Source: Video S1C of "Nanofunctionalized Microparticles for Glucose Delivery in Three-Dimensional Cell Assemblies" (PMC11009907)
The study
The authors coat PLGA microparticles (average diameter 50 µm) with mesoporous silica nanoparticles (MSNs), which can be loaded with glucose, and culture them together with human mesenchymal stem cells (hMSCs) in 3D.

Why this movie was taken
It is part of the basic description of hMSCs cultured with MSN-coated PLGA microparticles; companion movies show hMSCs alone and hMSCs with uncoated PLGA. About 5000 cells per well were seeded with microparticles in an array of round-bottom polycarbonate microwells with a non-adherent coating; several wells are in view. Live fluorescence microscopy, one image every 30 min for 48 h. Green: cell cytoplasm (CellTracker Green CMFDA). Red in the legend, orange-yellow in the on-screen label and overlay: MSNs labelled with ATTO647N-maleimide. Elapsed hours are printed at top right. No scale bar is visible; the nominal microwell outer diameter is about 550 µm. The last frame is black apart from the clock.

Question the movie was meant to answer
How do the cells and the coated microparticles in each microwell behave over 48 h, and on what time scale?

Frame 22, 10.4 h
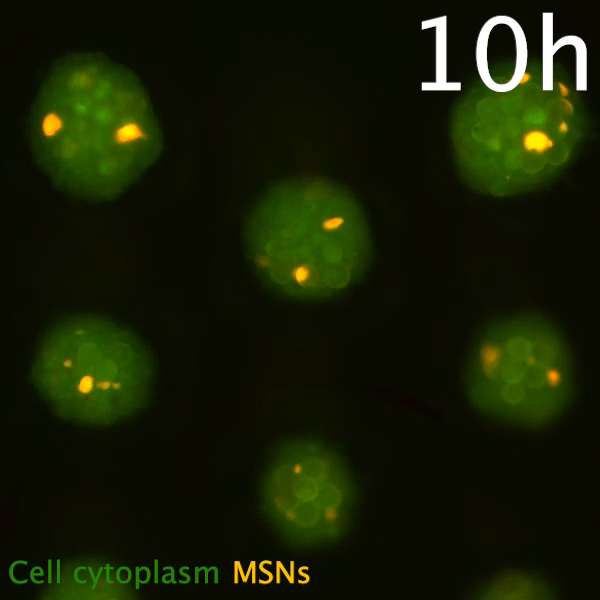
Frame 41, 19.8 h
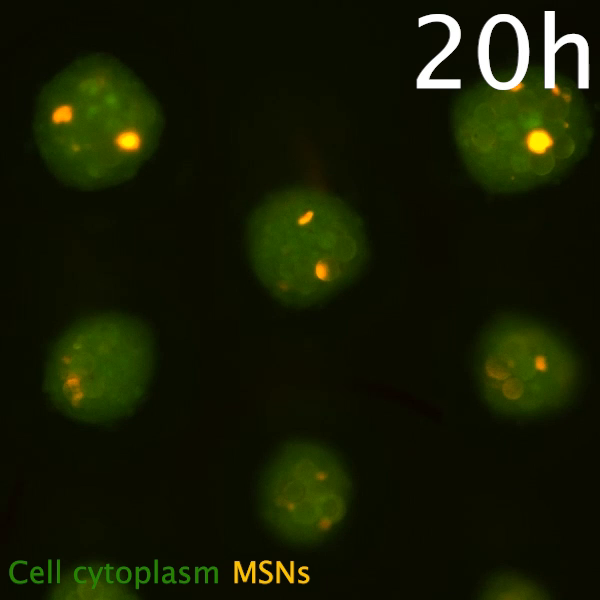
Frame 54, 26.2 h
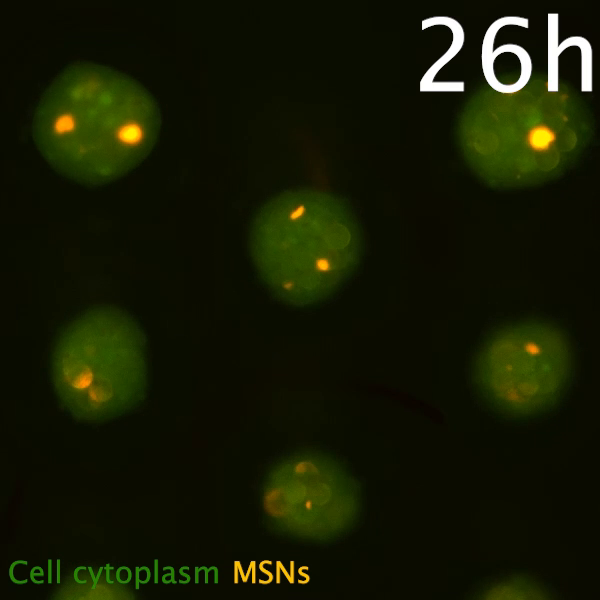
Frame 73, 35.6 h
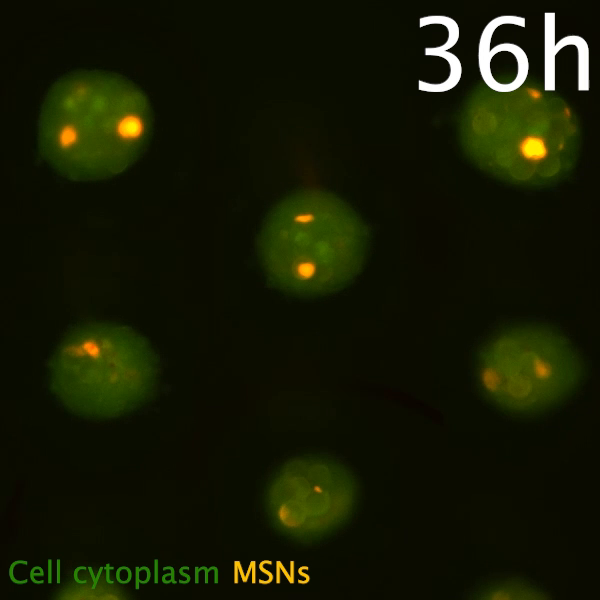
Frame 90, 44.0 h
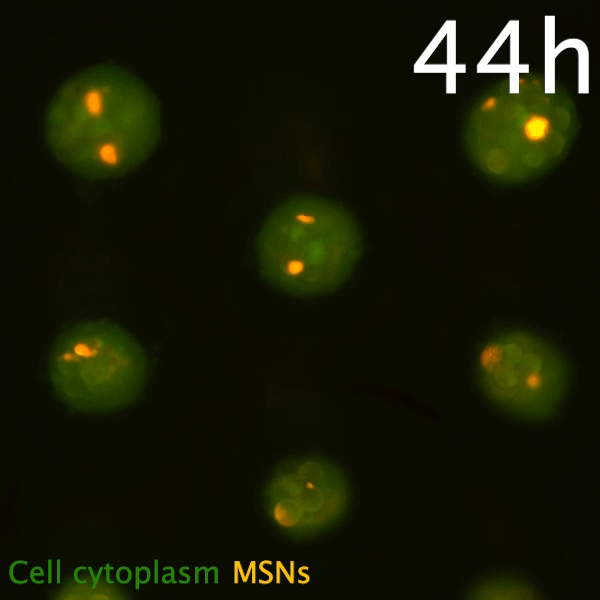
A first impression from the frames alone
MSN signal on whole spheres, as discs, shells and crescents, becomes evident only after about 10-24 h. Frames: in the first hours, MSN signal is mainly compact patches, and most spheres show only a cell-channel outline despite frequent turning. A broad glow appears in the right microtissue near 10-11 h, discs near 16 and 22 h, capped spheres in the left one near 23-33 h, and crescents in the lower one from about 24 h. Rolling can reveal hidden coated spheres, but late onset in three wells is curious because turning was greatest earlier. Inference: alternatives are nanoparticles spreading from clumps, ATTO647N unquenching as mesoporous silica erodes, cells thinning over the spheres, or fading CellTracker unmasking a weak coat. A faint late glow also occurs in companions without MSNs, so only the strong discs and crescents count. If real, it would report a coating that changes during the glucose-delivery window.

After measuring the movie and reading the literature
Late-glowing coated spheres mostly reflect tissue turning
Plastic spheres that seem to light up with nanoparticle signal after 10-24 hours were probably already coated unevenly, and mostly come into and go out of view as each small ball of cells rolls, although a slow late rise in two wells remains unexplained.

Untested first: without z-stacks, raw channels or a cell-free time series, this movie cannot prove that a late bright sphere is one seen earlier. What follows is the best reading.

The shapes are real. In 3 of 3 named wells, MSN-channel discs, caps or crescents appear at the stated times. The strong discs far exceed all 6 uncoated-PLGA wells; the lower crescents exceed them modestly.

The right well argues most clearly against a coat that gradually appears. A compact patch present at 8.4 h broadens, frame by frame, into the glow of 10-13 h. A disc then rises fivefold in half an hour (16.3 h), peaks at 21.8 h and is back to its starting level by 24.3 h, while a second patch in the same spheroid stays at 15-17k. Spreading or dye unquenching should persist. In the lower well a dim red sphere is already visible at 0-1.5 h, though weaker than the late crescents.

Rolling is the likely cause. With turning measured in green, red changes track turning in 5 of 5 wells, moderately (rho 0.32-0.57). The four largest changes examined, chosen by eye, all fall in frames of strong turning. CellTracker fading adds a general reddening in all 3 movies, including the two without MSNs.

Several measurements go the other way. Turning was greatest early in 2 of 3 wells, as the first reader said. The left disc brightened 20% at 30.2 h with almost no turning. In the calm last hours the lower crescent rose about 60% beside a flat punctum, and the left patch broadened while its peak fell. Compaction, thinning cells, slight tilt or local nanoparticle movement could each do this, and none was tested.

The source paper supplies a plausible starting state. Figure S1 shows coated particles in water without cells: dim rings beside bright discs and partial caps, though the text calls the coat uniform. Figure 4C shows a speckled whole sphere inside a spheroid, and the authors report minimal release. SEM in serum medium still shows coat at day 2. That the movie's batch resembled Figure S1 is inference. The passages read mention neither rolling nor late appearance.

Conclusion: mainly unevenly coated spheres rolling into view, about 75% for the right and lower wells and 60% for the left. The nearest opened work is the source paper itself. Confocal stacks of the same spheres over time would settle the residual rise in two wells.

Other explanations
1. Nanoparticles spreading from clumps (about 0.12 as main cause in at least one well; left is the best candidate). For: the left clump breaks into spots around 18-20 h, and its late blob broadens while its peak falls. Against: right-well signal reverses; Figure 4C and text report an even coat with minimal release. Not excluded.
2. ATTO647N unquenching (0.02). For: slow late rise of the lower crescent. Against: neighbouring punctum and second right patch flat; right disc falls about eightfold in 2.5 h.
3. Cells thinning or compaction over spheres (0.1 as main cause, likely contributor). For: all wells shrink; fits slow late rises and the left 30.2 h step. Against: cannot give half-hour rise and fall in the right well. No measurement of cell thickness was possible.
4. CellTracker fading (contributor; about 0.1 as main cause of faint glow). For: R/G rise in all 3 movies. Against: strong discs exceed the MSN-free wells.
5. Lensing by a PLGA sphere in front of a clump (0.05-0.1, untested). For: unlabelled spheres look bright green in the control. Against: granular, partly covered discs.
These overlap and do not sum to one.

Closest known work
PMC11009907 (source, opened): nearest. Same particles; Figure S1 and 4C show discs, rings and caps as coating geometry. Differs: no per-sphere time course and no mention of rolling.
PMC12522083 (opened by search terms only): hybrid hMSC-microparticle spheroids in thermoformed microwells, compaction over 96 h; the term search returned no passage on rotation or nanoparticle coats.
PMC7385057, PMC8429013, PMC8417285 (abstract openings only, not opened): microparticles inside spheroids, no fluorescent coat over time.
What is left as new is only the caution that single-plane movies of rolling spheroids can mimic a changing coat, and the unexplained late rise in two wells.

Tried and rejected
Thin coat on all spheres at 0 h from the red/green slope of sphere rings: main 0.38-0.52 against uncoated PLGA 0.33-0.37 at frame 1, overlapping enough that I do not claim it. Turning measured from red suggested the right well turned as much at 14-19 h as at 0-4 h; since that is circular, the green measure replaces it. The green measure is itself imperfect: MSN display colour adds to green, and masking of bright areas removes only the strong part. First per-well totals for the lower well included the printed label and were replaced by the cropped totals of; blob lists in a check also contain label pieces, which I ignored. The earlier claim that no well shows net gain was too broad: lower rises 23%.

